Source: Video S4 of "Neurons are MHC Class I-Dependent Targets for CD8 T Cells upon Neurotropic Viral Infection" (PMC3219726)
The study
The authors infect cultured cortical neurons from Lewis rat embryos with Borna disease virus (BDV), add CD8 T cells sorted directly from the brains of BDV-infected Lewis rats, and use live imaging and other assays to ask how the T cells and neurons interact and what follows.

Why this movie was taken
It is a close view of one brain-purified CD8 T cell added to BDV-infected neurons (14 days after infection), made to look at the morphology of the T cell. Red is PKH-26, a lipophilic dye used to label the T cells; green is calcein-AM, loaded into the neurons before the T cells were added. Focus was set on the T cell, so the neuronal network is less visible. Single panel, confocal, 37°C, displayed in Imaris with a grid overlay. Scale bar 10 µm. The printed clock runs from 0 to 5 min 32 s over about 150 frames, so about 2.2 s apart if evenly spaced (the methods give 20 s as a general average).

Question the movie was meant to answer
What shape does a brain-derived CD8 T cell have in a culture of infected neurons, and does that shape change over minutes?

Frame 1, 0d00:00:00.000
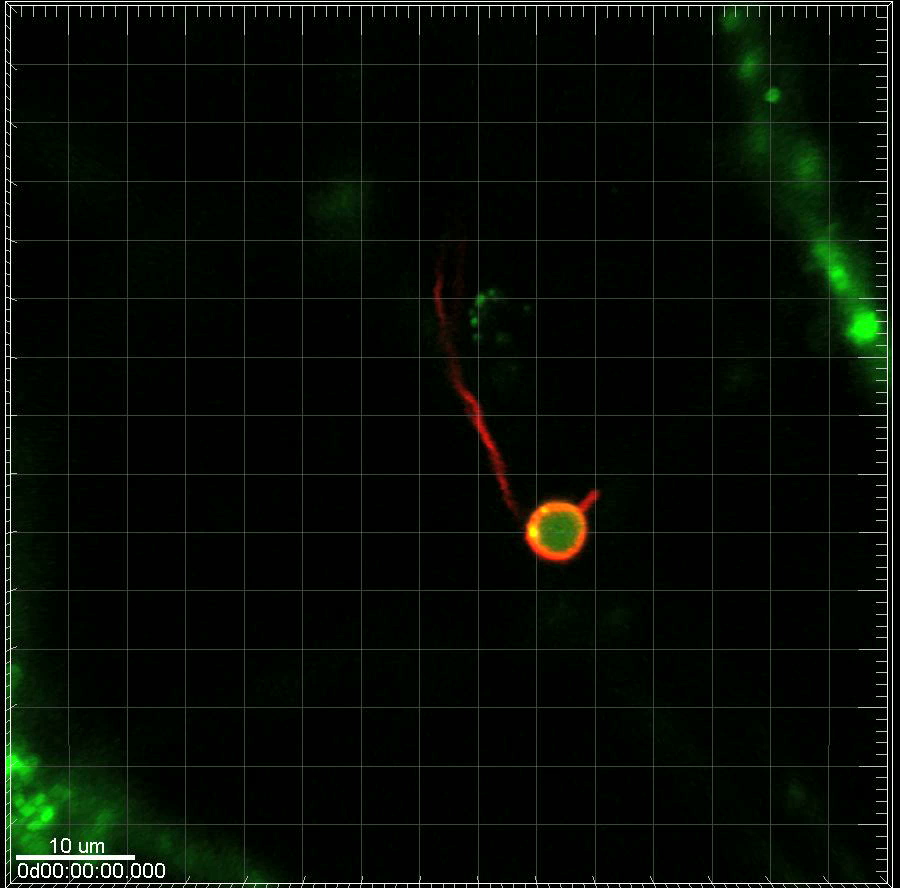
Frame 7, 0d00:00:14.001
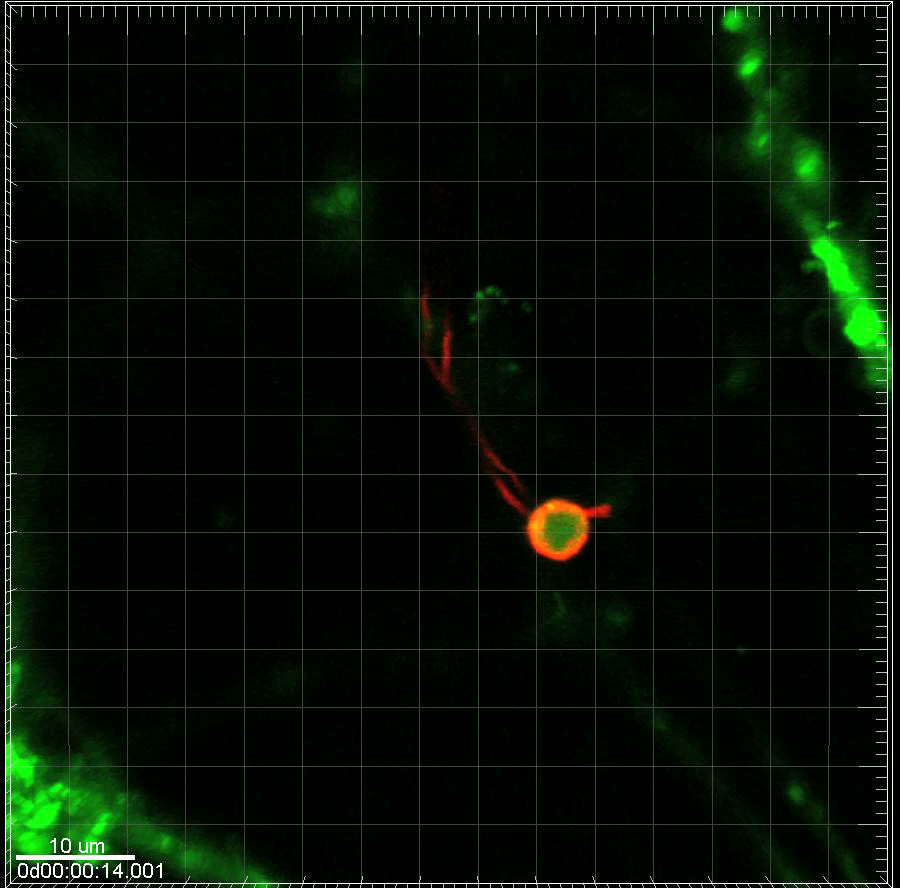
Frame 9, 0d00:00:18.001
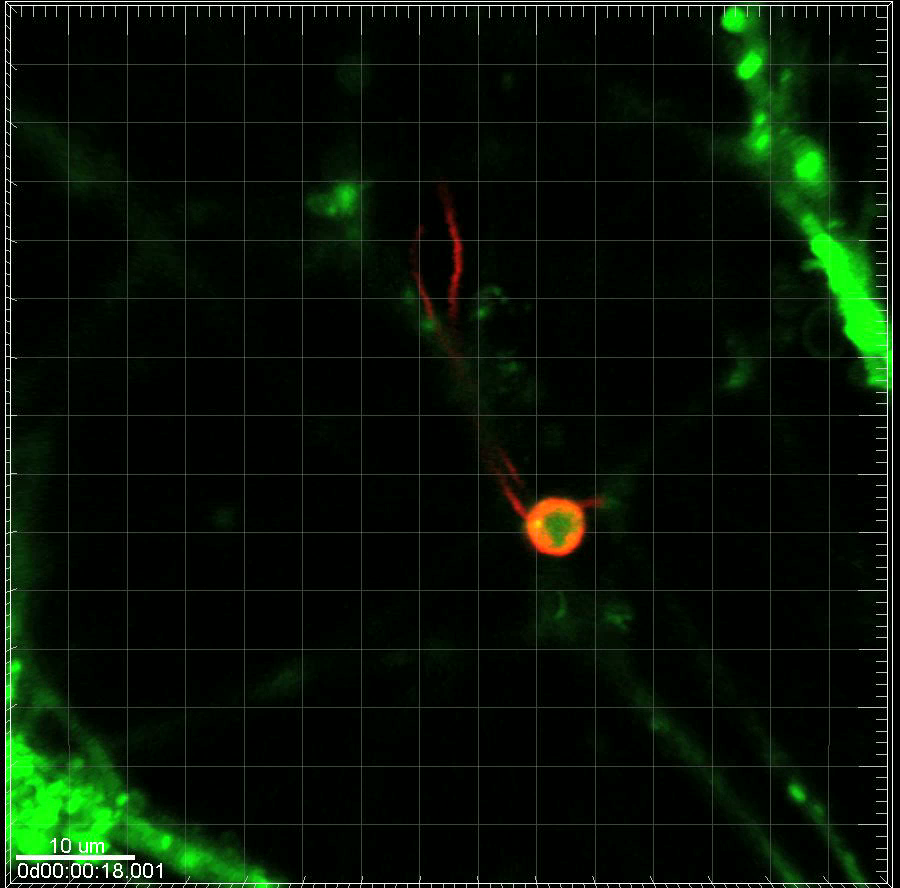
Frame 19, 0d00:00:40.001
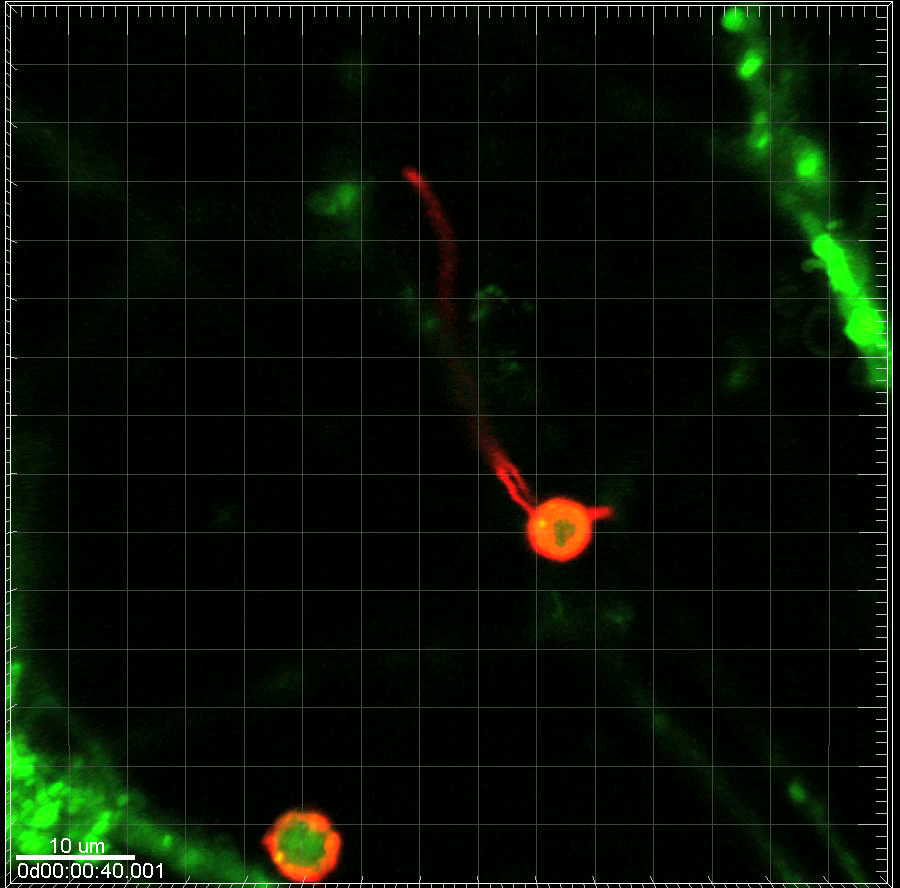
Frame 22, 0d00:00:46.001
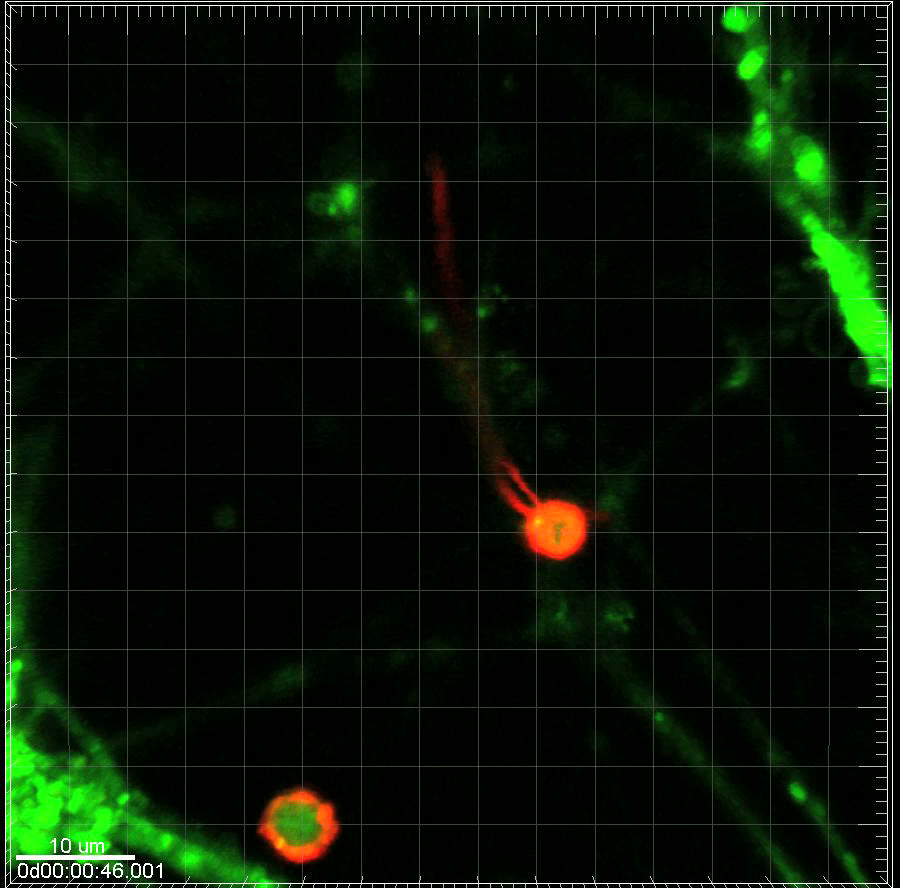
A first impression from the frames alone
Free-ended T-cell filaments look too floppy for a stiff bundle and too stable for a bare membrane tether. Seen: two thin filaments keep maximum reaches of about 26-31 µm for 5.5 min. Meanwhile they kink within a few µm (1:00, 2:22, 4:52), loop and cross, and some kinks relax in about 2 s. Known: microtubules and tightly crosslinked actin bundles are much stiffer than this bending suggests. A bare membrane tube that has lost its far anchor is normally pulled back by membrane tension within seconds to minutes, with forces of order 10 pN. Inference: my order-of-magnitude estimate of drag on a 30 µm strand in a flow of about 0.4 µm/s is around 0.01 pN. That is enough to orient a floppy strand but far too little to hold a tether out. The filaments may therefore contain a sparse flexible skeleton, such as a few actin filaments, or the membrane may have very low tension or be kept from flowing back. The notes settle on passive flexing but do not ask why the strands persist. A filament in companion Video S5 is drawn back within about 40 s, so persistence here may be a separate state.

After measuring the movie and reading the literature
Floppy T-cell threads drift yet stay long
In one brain T cell, two very thin threads sway like loose string in a slow current, the longer reaching about 30 µm throughout five and a half minutes, while a thread on a second cell in a sister movie shortens and then collapses within about 40 seconds; why they stay out is untested.

The tests that would settle the cause (cytoskeleton and tension markers, drugs, stopped flow, fast 3D) cannot be run on these files. What can be measured is the behaviour of three threads on two cells.

In S4 one stationary brain T cell carries two thin threads. The longer reaches about 30 µm from the cell edge from start to end, without lasting shortening. The first reader's claim needs narrowing: two threads are never seen together at 28 µm (0 of 150 frames), but are at 24 µm in 52, evenly over the movie. Tips range over 17 µm in steps near 1 µm, which excludes a single fixed anchor but not brief contacts. Some bends last several frames; the quickest may be scan distortion.

The threads point at 112 ± 5° while one cell drifts past towards 114° at 0.41 µm/s. This fits passive streaming. Against it, the window-by-window correlation is weak (r=0.32, six windows), and the later turn to 121° has no flow reading.

The mechanical puzzle is half right. A dense bundle looks unlikely. But bending does not reveal a skeleton: apparent persistence length, 35-50 µm at short range, overlaps a bare membrane tube. Persistence is the better argument, since drag near 0.01 pN could not hold out a tube pulled in by picoNewtons; these are estimates with assumed moduli. Whether a core, pinned membrane or low tension resists is untested.

In S5 one thread on one cell shortens over some 15 minutes, perhaps partly through focus loss, then collapses: about 15 µm in one 7.9 s interval, with a bulb at its tip, gone in about 38 s. Tension held back until support failed is one inference; active retraction is not excluded. Bulb brightness is saturated and not used.

Threads occur in 1 of 5 other movies opened. Neither S6 (non-infected) nor S7 (infected) shows any in 150 frames, though the detector finds those of S4 and S5 at that scale. Nothing here links the mechanics to infection.

The paper reports these projections as very dynamic, with rapid contraction; Figures 3 and 4 do not plot them. The nearest opened paper, PMC8230032, describes long neutrophil tethers that do not retract quickly after release; PMC4928115 describes streaming, very flexible slings. What remains new is a case of this in two brain CD8 T cells in nearly still medium.

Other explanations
(1) Sparse actin core bearing membrane compression, ~25%. For: HL60 cytonemes contain F-actin (PMC3736131); theory allows a tube to stabilise an enclosed bundle. Against: that theory finds one fibre unstable (PMC3605414); no marker here; bending does not require it.
(2) Dense bundle or microtubules, kinks from projection or scanning, ~10%. For: single plane, ~2 s frames, threads leave focus, apparent persistence length is not pure thermal bending. Against: multi-frame in-plane bends; millimetre microtubule persistence length (established knowledge).
(3) Tips transiently anchored out of plane, ~7%. For: tips pass near a dim green speck; depth unknown. Against: tip range 17 µm in x with ~1 µm steps.
(4) Constant reach is a focus or display artefact, ~3%. Against: three thresholds give ~30 µm; the middle third drops to 26 µm at the highest one.

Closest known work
Nearest opened: PMC8230032 (review, neutrophil tethers ~200 nm thick, up to ~20 µm): long released tethers do not retract quickly and become slings, but retract given time; actin inside not demonstrated. Left as new: only the same kind of behaviour in brain CD8 T-cell projections at drift near 0.4-1.1 µm/s, for several minutes, in 2 cells.
PMC4928115 (passages opened): 2-30 µm neutrophil tethers, slings follow streamlines, very low bending modulus inferred; high shear, P-selectin.
PMC7014225 (opened): flexible neutrophil cytonemes up to 80-100 µm, inducible by actin depolymerisers; long flexible filopodia of B lymphocytes.
PMC3736131 (opened): cytonemes up to 100 µm, F-actin positive.
PMC3605414 (opened): filopodium stability theory.
PMC3219726 (source): same projections, no mechanics.
Not obtained: McDole TCEP paper, PMC3514515 and PMC4317544. A closer precedent may be there.

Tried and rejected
Both threads at 26-31 µm throughout: not supported (0 of 150 frames show two at 28 µm). Bending as proof of actin: rejected; estimates overlap. Red signal conserved in the bulb: dropped, saturated. Thread direction following flow over time: weak, r=0.32 over 6 windows. S4 and S5 as separate states: not testable with one cell each. A single fixed distal anchor: rejected from tip range. S6 as a control for infection: rejected, because S7 (infected) also shows none. Tension from sideways wander, 0.02-0.03 pN, matches the drag estimate in order of magnitude only.

